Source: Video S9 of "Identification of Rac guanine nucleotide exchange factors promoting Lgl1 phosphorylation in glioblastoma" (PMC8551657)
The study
The authors use CRISPR/Cas9 to knock out PREX1, an activator (guanine nucleotide exchange factor) of the small GTPase Rac, in glioblastoma cells isolated from patients. They then examine Lgl1 phosphorylation, cell shape, motility and differentiation state.

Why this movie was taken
It shows unmodified parental PriGO9A cells, from the second patient studied, as the reference for a PREX1-knockout clone filmed separately. Cells grow as a monolayer on laminin in serum-free neural stem cell medium with EGF and FGF2, and were filmed at 37 °C. This is a single panel of live phase-contrast imaging with a 10× objective; there is no fluorescent marker, and grey levels are optical contrast only. The methods state one image every 10 min for 90 min, but the file seems to hold about 26 distinct frames, so the true interval and duration are uncertain. No clock or scale bar is visible in the first and last frames.

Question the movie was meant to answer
What shapes and protrusions do parental PriGO9A cells have, and how, if at all, do they move over time?

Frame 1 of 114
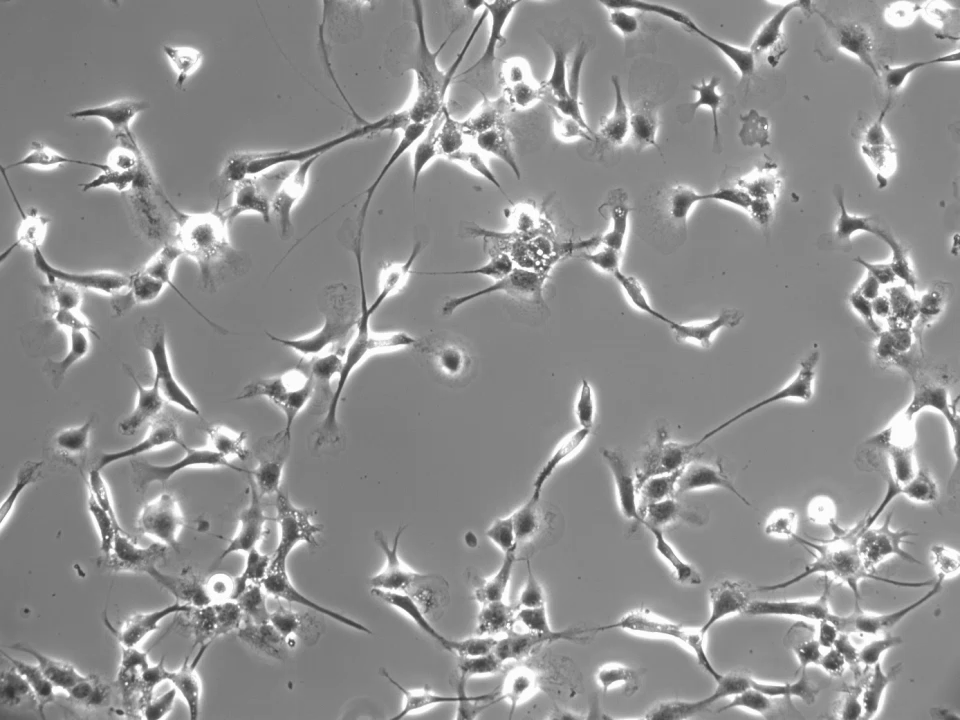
Patient-derived glioblastoma cells adhere to laminin through integrins and, in EGF and FGF2, keep a neural-stem-like, migratory state. In other work on such cells, PREX1 is switched on jointly by G protein βγ subunits and the PI 3-kinase lipid PIP3, and activates Rac to promote motility (PMC5352422); Rac is known to drive the branched actin assembly that pushes out flat lamellipodia, while myosin II contraction pulls the cell body forward and retracts the rear. PREX1 also raises atypical PKC activity (PMC5352422), and atypical PKC phosphorylates and inactivates the polarity protein Lgl1 (PMC4294391). These parental PriGO9A cells retain PREX1, so they set the baseline for shape and motility against which the knockout will be judged.

The population is sparse and strikingly mixed in shape. Many cells are spindle-shaped or bipolar, with one or two long processes, and several end in a thin, ruffled fan, probably a lamellipodium, opposite a narrow tail. That asymmetry suggests front–rear polarity, though one frame cannot show direction or speed. Other cells extend several processes, and many gather in compact clusters or chains joined by long, thin processes, leaving bare laminin between them. A few are round and strongly haloed because they are thick and weakly spread; they could be mitotic, detaching or dying, which later frames may separate.

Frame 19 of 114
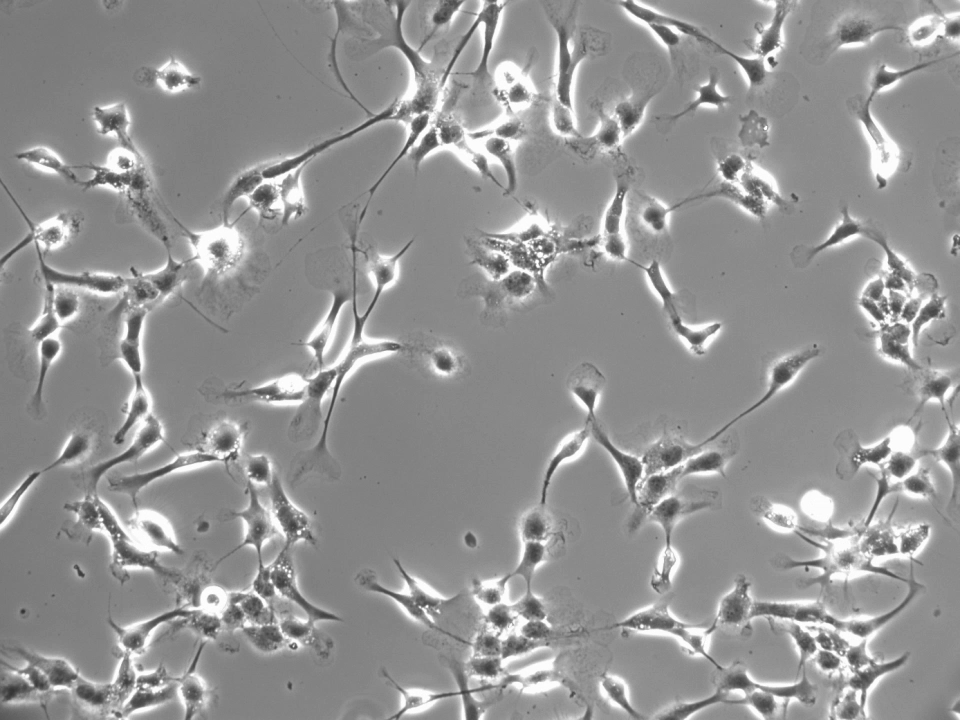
The fans now prove to be working leading edges, supporting the earlier lamellipodium reading. In the left half of the field, a spindle cell moves in the direction of its fan while its opposite tail shortens, until the fan meets a neighbouring chain and the cell becomes a link in it. Rac-driven branched actin probably pushes this front while myosin II pulls in the rear, though neither is labelled here.

Advance is not uniform. Nearby, one cell swings into line behind its broad fan as its side process retracts; another extends a fan into bare laminin while its body stays almost still, so protrusion and body movement can be uncoupled. A third cell loses its long process to the group above and shortens toward its neighbours, suggesting released adhesion or contraction.

The compact clusters rearrange but largely stay put, perhaps held by cell–cell contacts. Round cells start to differ. At the lower right, a uniformly bright sphere becomes two-lobed by frame 19, as a dividing cell would, though a sphere starting to respread is not excluded. At the lower left, a spread cell pulls up into a thick, haloed lens with a pointed end, so rounding can follow from retraction. Other spheres do not change, and their state is unresolved.

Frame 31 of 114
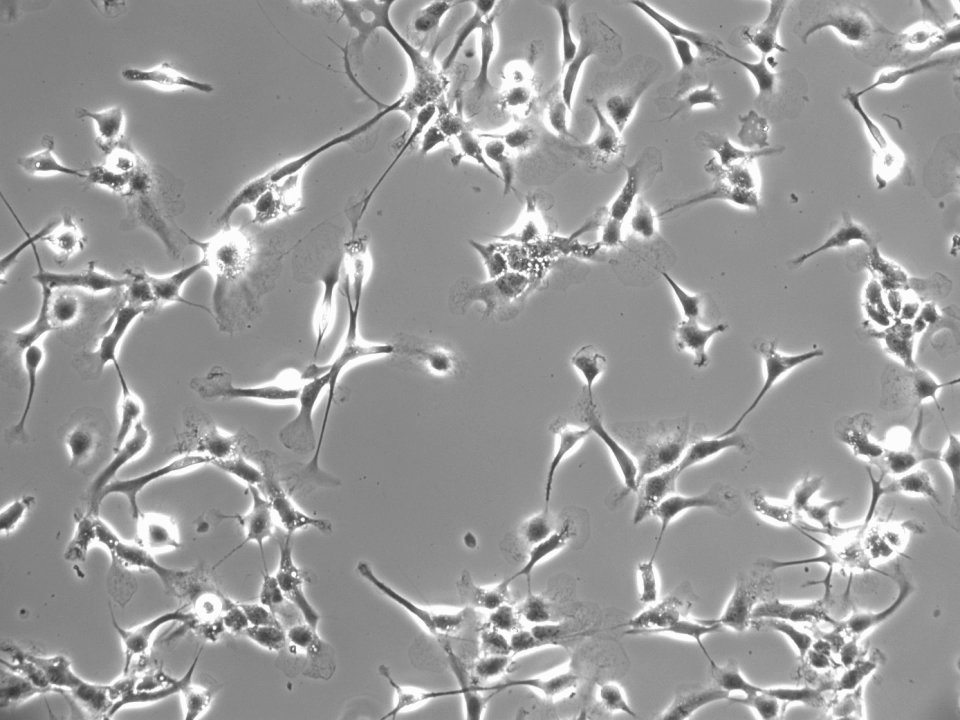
The cells keep remodelling their polarity, both building it and dismantling it, and one of them appears to divide. At the lower right, the two-lobed sphere turns into a knot of ruffling, blebbing surface by frame 25 and then into two similar cells, each with its own dense body and processes, by frame 31. The haloed cell beside it persists separately, so one round body has given two, best read as mitosis followed by respreading of the daughters, although no chromosomes are labelled.

At the upper left, an isolated, compact cell with short spikes stretches into a bipolar spindle, presumably by concentrating protrusion at two opposite ends.

Contractile retraction is just as active. At the left edge, the long tether between two cells breaks; one shortens, while the other becomes a compact body ringed by a flat lamella, so it loses its tail but keeps protruding. In the right-centre area, a pair of joined cells lets go of the chain above and draws together, probably through adhesion release and myosin II pulling.

Contacts also form: in the lower-left network, a cell stretches across a gap and joins neighbours into an arc. Inside that network, the lens-shaped cell shortens its pointed process and becomes rounder, by mitotic entry or simple retraction.

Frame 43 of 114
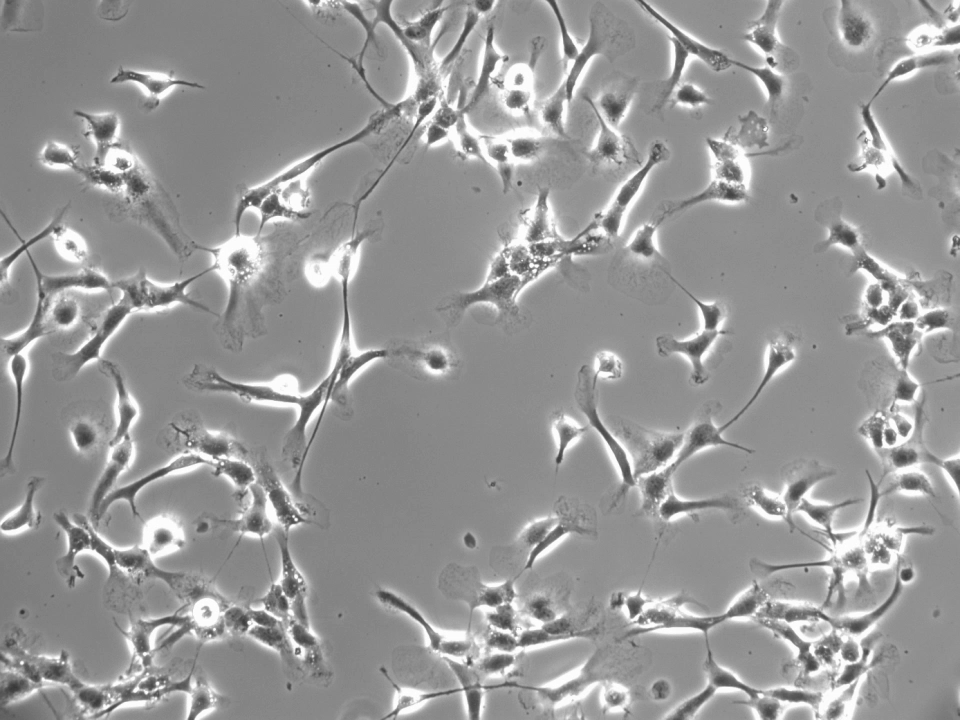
The cells switch the same end of a process between adhesion, retraction and protrusion, so polarity here is labile. In mid-field, the cell hanging from the apex of a chain loses its lower anchorage and draws in its long tail, presumably as adhesions release under myosin II tension. At the left, a thin tether between two cells widens into a blunt, ruffled tip, suggesting that actin-driven protrusion is restarting there. The isolated spindle at the upper left sprouts a third process, so its bipolar shape was transient.

Rounding is quick. Beside the vertical chain left of centre, a fan-fronted spindle first collapses into a bright teardrop, then into a sphere against the chain. Mitotic entry or wholesale retraction could explain this. At the right edge, a long-lived, uniformly bright sphere elongates by frame 37 and by frame 43 is replaced by two small, domed bodies lying side by side, each with its own dark centre, while the cells that flanked it are still there. That makes a second probable division. The lower-left rounded cell has not divided.

The central cluster elongates while its marginal cells keep extending fans, so cohesion does not stop protrusion.

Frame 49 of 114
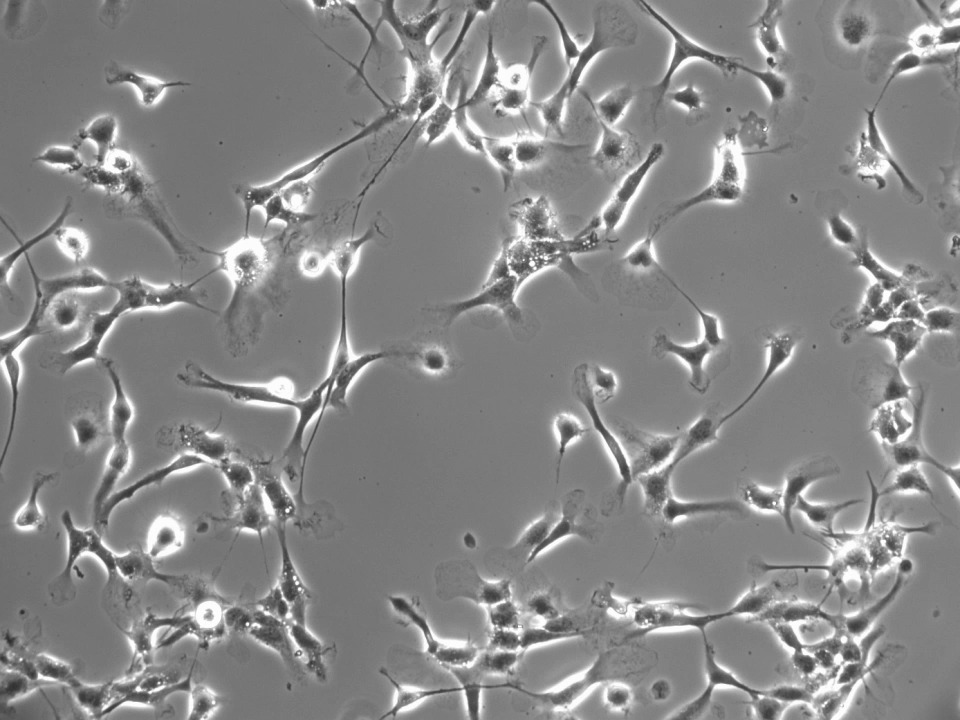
The cells reshape mainly at their tips over this short interval, pruning some processes and restarting ruffles on others, while the network hardly moves. In the right-centre group, a cell loses its side process into bare laminin as its body shifts into line with the long process it keeps. The forked spindle at the lower-left arc likewise resorbs its spur. Selective pruning of this kind sharpens a cell's axis, probably by local adhesion release and myosin II pulling, while the surviving arm stays anchored.

Protrusion continues elsewhere: the central cluster replaces its pointed apex with a broad ruffled lobe, and cells along the arc ruffle more densely, consistent with renewed branched actin assembly. At the upper left, a rounded cell in the small group puts out a pointed process.

The sphere beside the vertical chain is smaller and less haloed but undivided; the lower-left rounded cell has only become more teardrop-shaped. Neither yet supports division over retraction, and shrinkage of the first could also reflect early death.

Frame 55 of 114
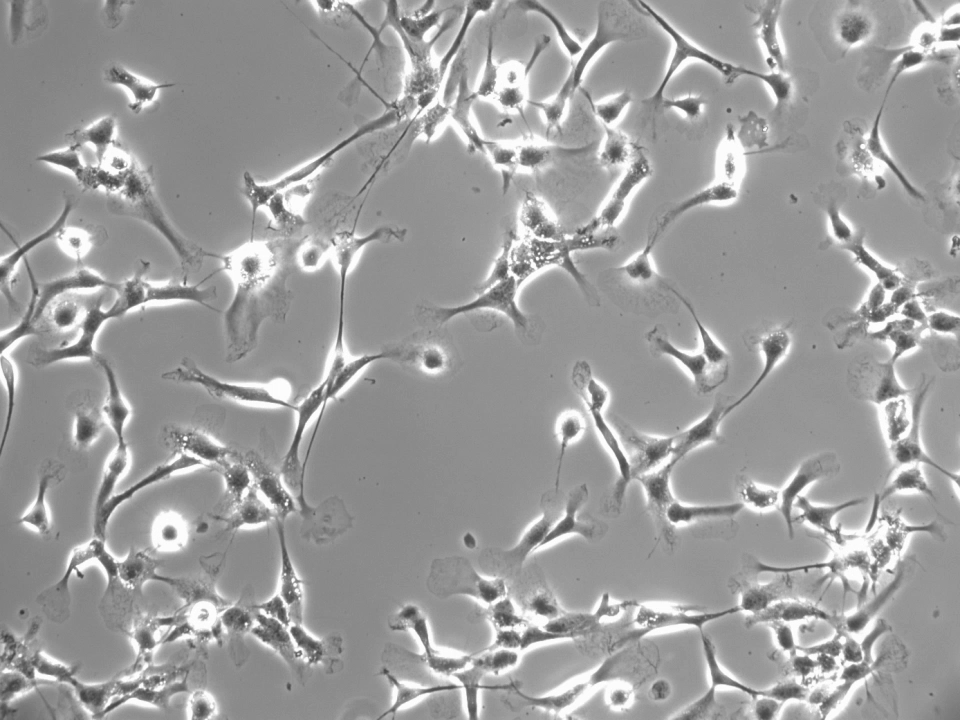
The cells are linking up and rounding up together. The lower end of the vertical chain in the lower-left network extends to meet the forked cell, which draws in its upper arm, so a gap becomes a junction. In the right-centre group, a small compact cell merges in outline with the fanned end of its spindle neighbour. The long spindle leaving the central cluster bends toward the upper group and appears to touch it. Cell–cell adhesion probably stabilises processes that make contact. Meanwhile the thin process beside the arc opens its ruffled tip into a broader lamella.

The lower-left teardrop cell loses its neck and becomes a sphere fringed by fine radial threads, probably retraction fibres. Mitotic entry gains support, but no division is visible. In mid-field, another teardrop rounds up while keeping its thin tail, so body contraction can precede tail release. The sphere beside the vertical chain becomes more irregular, hinting at respreading rather than division.

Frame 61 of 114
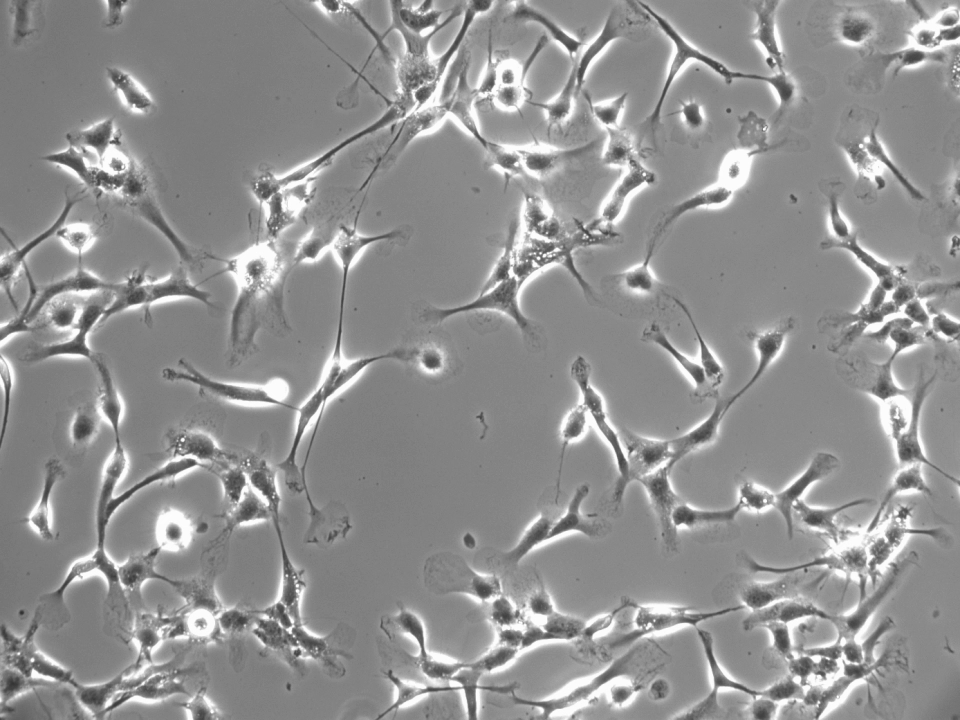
The cells reverse several rounding and contact events, so rounding here does not always lead to division. The mid-field teardrop flattens, elongates and reaches the neighbouring spindle while keeping its thin tail, which probably holds it anchored. The sphere beside the vertical chain left of centre also respreads as a single cell, becoming an elongated link between the chain and the large haloed cell. This favours retraction and recovery over mitosis or early death. The lower-left sphere stays round and undivided, so mitosis remains possible there.

Other cells are losing connections. At the upper right, a long tether breaks, leaving the lower cell with a short stump on that side and its opposite tail intact. Nearby, a small cell draws in its side process and becomes compact and spiky. The lower end of the vertical chain left of centre separates from the arc group and ends in a ruffled foot, while the neighbouring flat lamella crumples into ruffles. Probably actin assembly continues there while the edge adheres poorly, so it folds back instead of advancing.

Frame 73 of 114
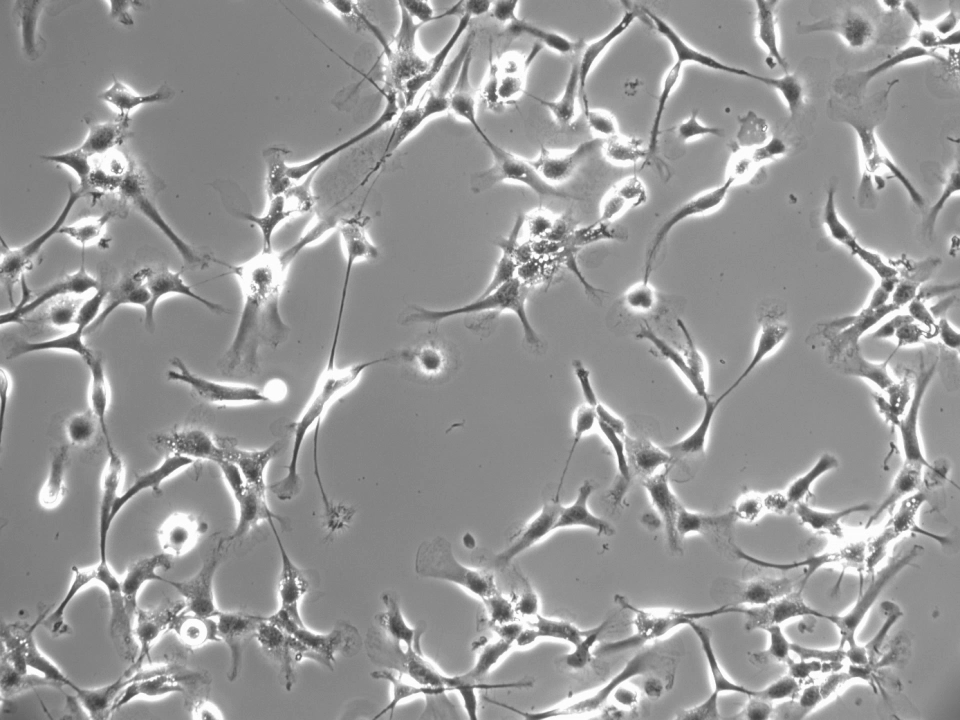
The cells are losing much of the flat lamella that was ruffling, so the ruffles now look like a prelude to collapse. Left of centre, the fan on the long process shrinks to a spiky knob while its shaft persists, and the foot of the neighbouring vertical chain narrows to a crumpled tip. Probably adhesions fail at the edge while the shaft stays anchored. The cell above the long vertical process still has its side arm at frame 67 and has drawn it in by frame 73.

Polarity sharpens elsewhere. At the left, a small cell loses its rear spikes and becomes a bright bulb behind a flat front, consistent with contraction at one end and protrusion at the other. At the upper right, a cell spreads a broad lamella. In the right-centre group, the V-shaped pair joins the neighbouring spindle.

The isolated upper-left spindle becomes multipolar and reaches the group below. The lower-left sphere remains undivided, so mitosis is still unproven.

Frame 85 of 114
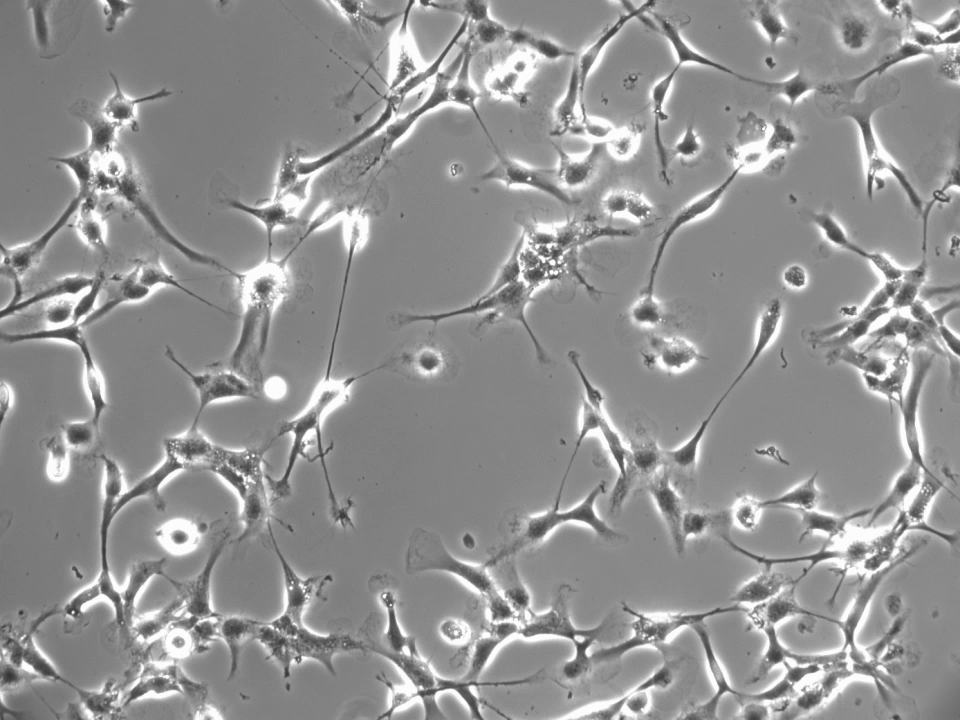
The cells turn a broad exploratory protrusion into a narrow link. At the left, the spindle beside the bright sphere pushes a flat veil across bare laminin to the arc below, and the veil then thins into a taut process. Rac-driven branched actin probably built the veil, with adhesion at its tip and myosin II tension straightening it. The large haloed cell's lamella also reaches this spindle, bridging the gap from above.

Other links fail. The vertical chain of the lower-left network parts between two cells, and the V-shaped pair in the right-centre group releases the neighbouring spindle and collapses into a compact, spiky mass, so the contact reported earlier was temporary. At the left, the bright bulb draws closer to its nearly stationary front, supporting rear contraction.

The domed cell at the lower end of the long mid-field spindle keeps its thick, haloed body while its thin lamella shifts from one flank toward the other, so it can redirect protrusion without flattening. The lower-left sphere is still undivided; its prolonged rounding keeps mitosis unproven.

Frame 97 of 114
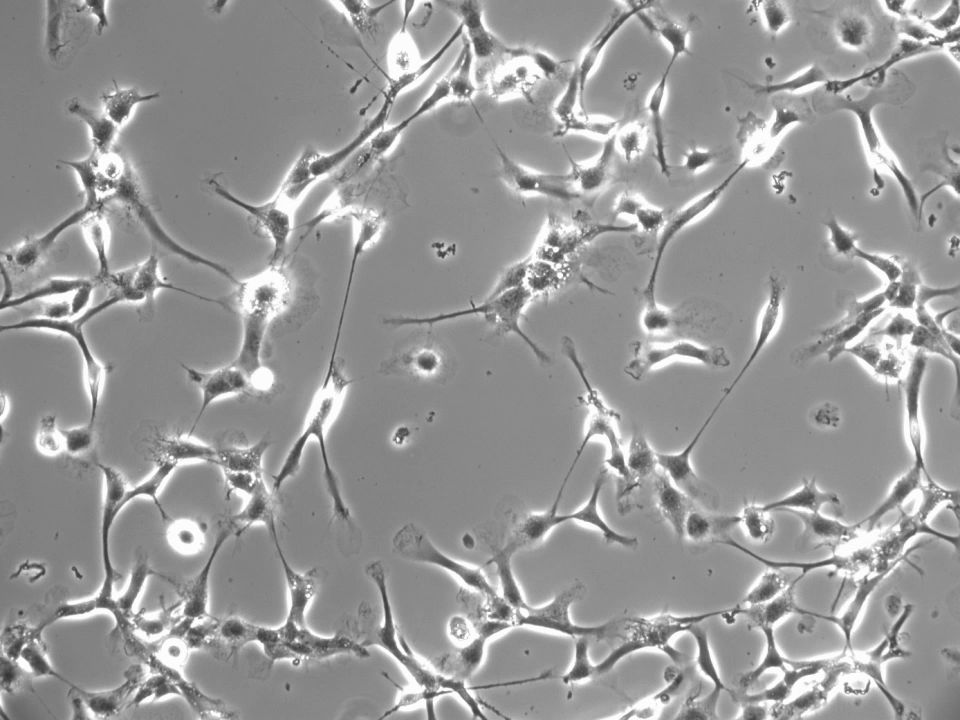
The cells recover from collapse: contraction has not stopped them from rebuilding protrusions. The compact, spiky mass in the right-centre group stretches out again as two joined bodies in line, with blunt, ruffled outer ends, so the V-shaped pair survived its collapse. The domed cell just above it, at the lower end of the long spindle, keeps its round body while its lamella broadens over bare laminin on one side. Left of centre, the spiky knob on its long shaft reopens as a flat veil, supporting the idea that the shaft stays anchored while actin assembly restarts at the tip. The large haloed cell also broadens its outer lamella while its opposite extension narrows.

Elsewhere, at the upper right, the tether between two cells has broken by frame 91; the right-hand cell becomes a spindle with a trailing tail and the left-hand one draws in, probably under myosin II tension. The isolated mid-field cell loses its thin process but keeps its lamella. The lower-left sphere remains undivided, so mitosis is still unproven.

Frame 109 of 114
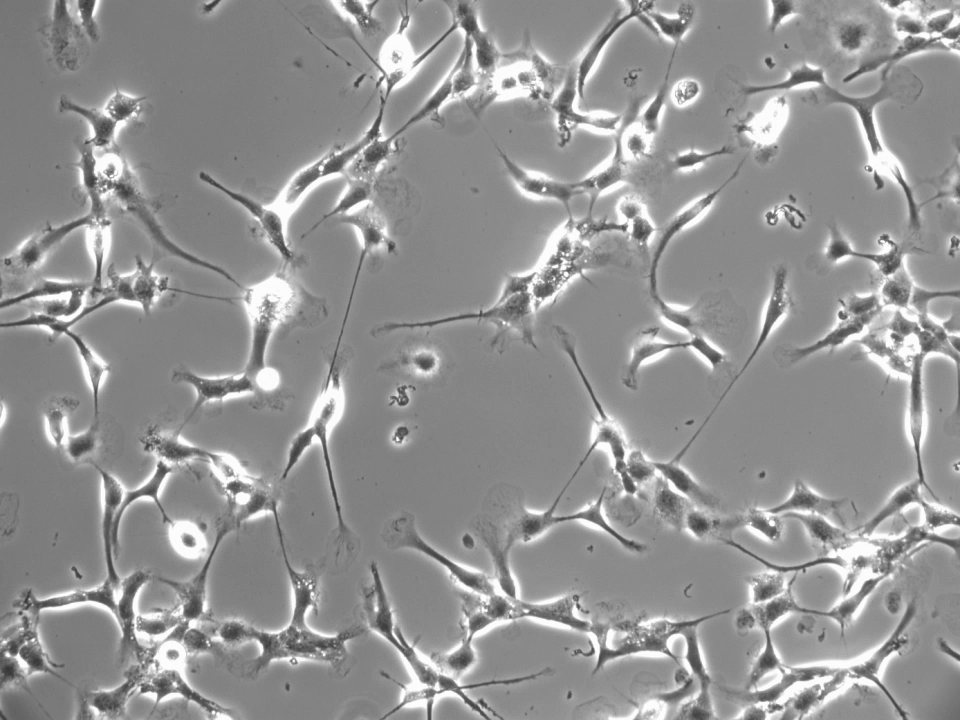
The cells in the right-centre group now show reshaping without much displacement. The domed cell at the lower end of the long spindle finally flattens and stretches its body, touching the pair below while keeping its broad, flat lamella. In that pair, the junction narrows to a thin bridge as the two bodies pull apart, consistent with opposed traction on a persistent cell–cell contact.

At the long spindle's upper end, the bright neighbour contracts into a thick mass between frames 103 and 109, leaving only a thin strand. Myosin II tension probably thins that junction before adhesion fails. Nearby, a compact cell elongates into a spindle.

A granular, bright sphere lies beside the central cluster at frame 103 and is gone from there at 109, when a similar one sits well away; it is probably a loose, dead cell, though the two need not be the same. A sphere that vanishes without leaving two cells therefore may simply have floated off. The lower-left sphere becomes oval, which mitosis could explain, but it remains undivided.

